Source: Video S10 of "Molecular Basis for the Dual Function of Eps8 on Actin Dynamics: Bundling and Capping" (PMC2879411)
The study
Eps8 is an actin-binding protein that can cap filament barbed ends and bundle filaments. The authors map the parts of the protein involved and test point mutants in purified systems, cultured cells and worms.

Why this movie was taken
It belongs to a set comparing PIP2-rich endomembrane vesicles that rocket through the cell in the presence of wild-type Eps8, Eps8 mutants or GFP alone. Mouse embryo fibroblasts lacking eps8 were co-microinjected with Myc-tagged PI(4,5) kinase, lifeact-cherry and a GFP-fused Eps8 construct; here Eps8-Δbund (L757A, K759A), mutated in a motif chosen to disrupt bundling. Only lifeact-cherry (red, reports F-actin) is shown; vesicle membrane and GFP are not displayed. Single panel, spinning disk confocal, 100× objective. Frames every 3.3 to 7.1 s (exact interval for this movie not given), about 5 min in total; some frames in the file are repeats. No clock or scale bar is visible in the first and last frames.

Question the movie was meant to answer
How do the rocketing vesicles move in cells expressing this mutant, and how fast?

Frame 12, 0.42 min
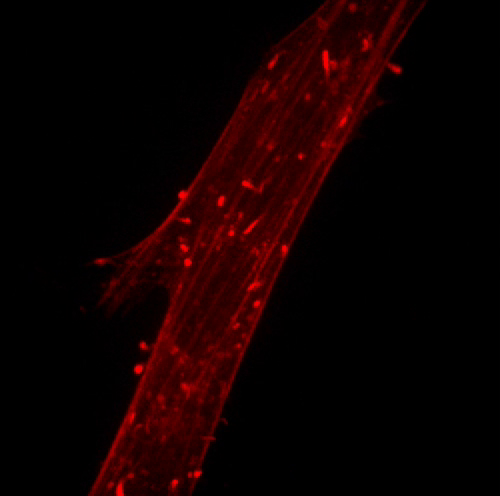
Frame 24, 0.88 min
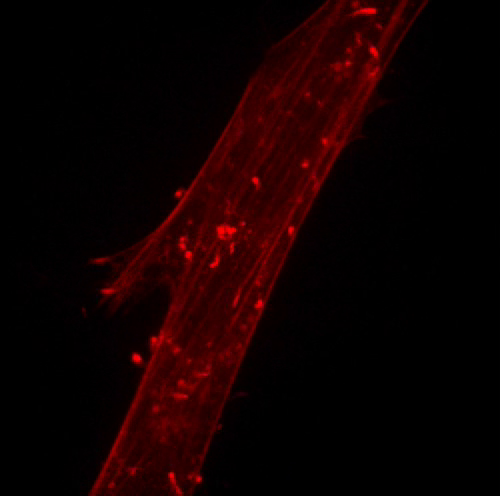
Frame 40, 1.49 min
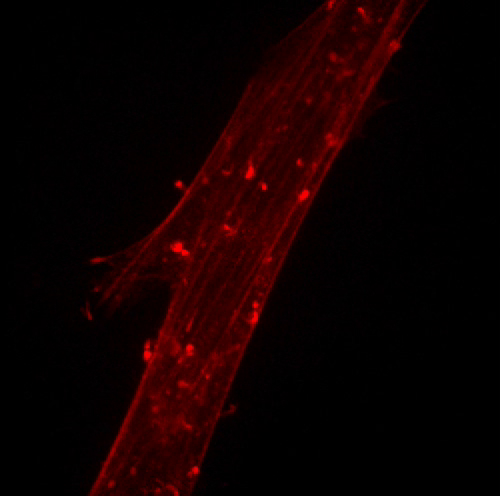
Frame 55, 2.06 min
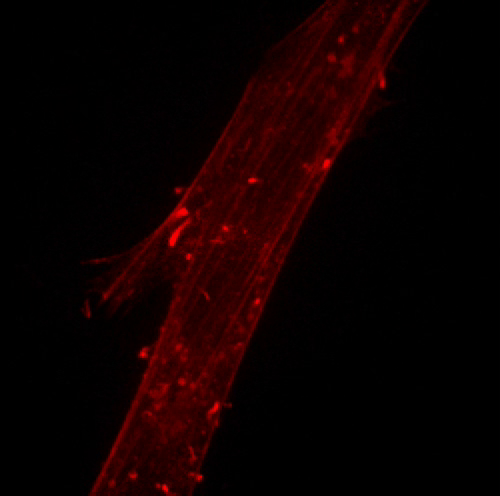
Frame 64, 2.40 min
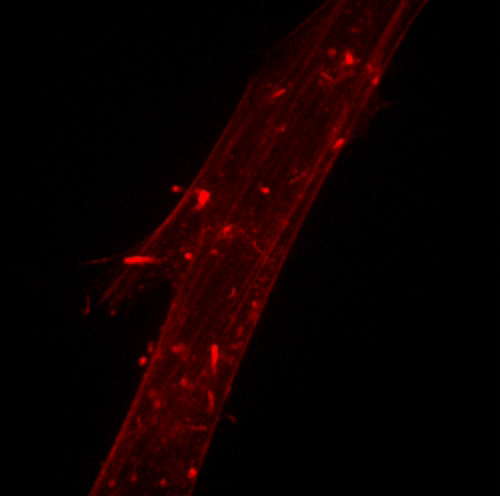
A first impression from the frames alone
A miniature comet stays confined for almost the whole movie while its axis keeps turning. A compact F-actin body stays within about one or two of its own lengths from roughly 0.3 to 5.0 min, while comets cross much of the cell. It is not simply static. In successive sampled frames it is elongated along the cell, across it or obliquely, and its centre wanders round a small area, most strongly before about 3 min and less later. Notes 2 and 12 describe a comet turning almost in place and a nearly stationary punctum, and these are probably the same object. Cell drift would move the neighbouring puncta with it. A vesicle pushed by actin while tethered, or one with tail growth so off-centre that it circles on the spot, would look like this. That would be a trapped but active state, distinct from a passive actin patch.

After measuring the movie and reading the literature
A trapped actin comet pivots about its tail
One short actin comet stays in one small area for almost five minutes and, for most of that time, swings its bright front around a nearly fixed tail end in both directions; it may be caught in a small finger of cell surface, as some comets at the cell edge are, but this was not tested.

The protrusion reading cannot be tested here: these movies show F-actin alone, in one plane or projection, without membrane, vesicle or z. What follows separates what is seen from what is inferred.

In fibroblasts overproducing PIP2, vesicles grow actin tails and rocket through the cell. The first reader noticed one short comet that hardly travels yet keeps changing its axis. It is real. A compact body sits near x=260, y=182 in all 89 distinct frames. It covers 232 px of path but ends 11.6 px from its start, while drift is at most 0.2 px per step. Identity is uncertain before frame 6.

Tracking changes the mechanism. In 21 free comets of this movie the bright end leads (mean cosine 0.85). In this comet it follows the motion poorly (0.31). Instead, in frames 19-96 the bright end points away from a fixed centre in 44 of 45 elongated frames, and the tail end scatters by 4.0 px against 10.2 px for the bright end. It swings like a clock hand about its tail. The nearby hub (22 of 58) and one edge object (33 of 64) do not show this. It turns both ways; steady rotation and a regular period are not supported. In frames 97-132 the object dims and rounds, and the pivot is not shown (5 of 8). This argues against off-centre growth and keeps the broader idea of a trapped, mobile comet.

What is the hinge? At the margin some comets stand outside the outline on dim stalks and wag. Fans of this sort are visible in 4 of 4 other movies, including GFP alone, but the statistic is clear in only 2 of 4. One S13 edge comet passes the pivot test (39 of 43) and, folded over the cell, looks like an interior comet. An automatic search found hinge-like geometry in 17 of 106 tracks, clearly interior only in the main movie and S9. So a short dorsal protrusion seen from above is plausible, about even odds. Against it, projected length does not shrink near the centre in frames 19-96, which suits a tail anchored inside the cytoplasm. What drives the swing is unknown.

The paper reports propulsion rates and tail localisation; Figs S7 and S8 show nothing of this. Filopodia sweep about their base and bacterial comets make protrusions. What remains new is a measured, reversing pivot in a vesicle comet, counted in two objects. A z-stack with a membrane dye would decide.

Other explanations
1) Intracellular comet, tail anchored (stress fibre, ER, adhesion), head sweeping in the plane: about 0.3. Same geometry; the lack of a length-radius relation in frames 19-96 favours it over a tilting rod. Not excluded.
2) Vesicle caged or tethered with the comet pushing outward (reader's first mechanism): about 0.1. Overlaps with 1; no vesicle label.
3) A bright punctum moving around a separate faint static patch: about 0.05. With the head away, contrast at the centre is 27.5 and 3 px behind it -2.3 in frames 19-96, so signal ends at the pivot, but a dim tail end and a static patch cannot be separated.
4) Off-centre tail growth, circling head-first (reader's second mechanism): below 0.05. Measured cos(head-motion) 0.31 against 0.85 in free comets, and both directions occur.
5) Passive patch, drift or noise: below 0.02.
6) Successive different puncta: about 0.05 after frame 9 (crops look continuous); uncertain before frame 6.

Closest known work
Nearest, PMC8960877 (passages opened): F-actin filopodia sweep and rotate about their base, mean about 0.37 deg/s on glass, counterclockwise bias. Same hinged geometry; differs in being filopodial bundles and slower than the median 26 deg per 3.4 s here (a step size that includes jitter).
PMC12421892 (passages opened): Listeria comet protrusions anchored to the membrane by ERM proteins; Methods mention bacteria 'traveling and rotating' in 3D. Differs in cargo and in being intercellular; no swing measured in the passages read.
PMC3728924 (review, passages and abstract): comet-borne pathogens form membrane protrusions; nothing on pivoting found.
PMC11796396 (keyword search of text): no pivoting passage found.
PMC3236215 (passages opened): PIP5K and Listeria comet length and speed; no pivoting passage found.
PMC12056559 (abstract only): simulated pinned filaments rotate or beat.
Left as new: a measured tail-fixed, reversing swing of a PIP2-vesicle comet, in one target plus one S13 edge comet.

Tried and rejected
Persistent one-way rotation: rejected, both directions occur. Off-centre circling: rejected. Regular 45 s oscillation: p about 0.04, lost over all frames, not claimed. Tilt from length against radius: significant over all frames, absent in frames 19-96. Pivot in frames 97-132: not shown, 5 of 8. Edge object B and hub: fail the pivot test; edge B trackers mix two blobs. Edge A: 0.38 (null 0.09) about its median, 0.71 (null 0.54) about a hand-set base; the earlier edge-A and long-comet trackers in a check jumped and were discarded. Hand-guided long comet in a check gave ambiguous polarity, so polarity rests on 21 automatic free tracks; in other movies the same polarity check is weaker (S9 0.60, S12 0.77). S13 edge fan 2: 0.48, null 0.24. Literature searches on PIP2 vesicles and vesicle-tipped protrusions found no match, but older PIP5K papers may lie outside the open collection.

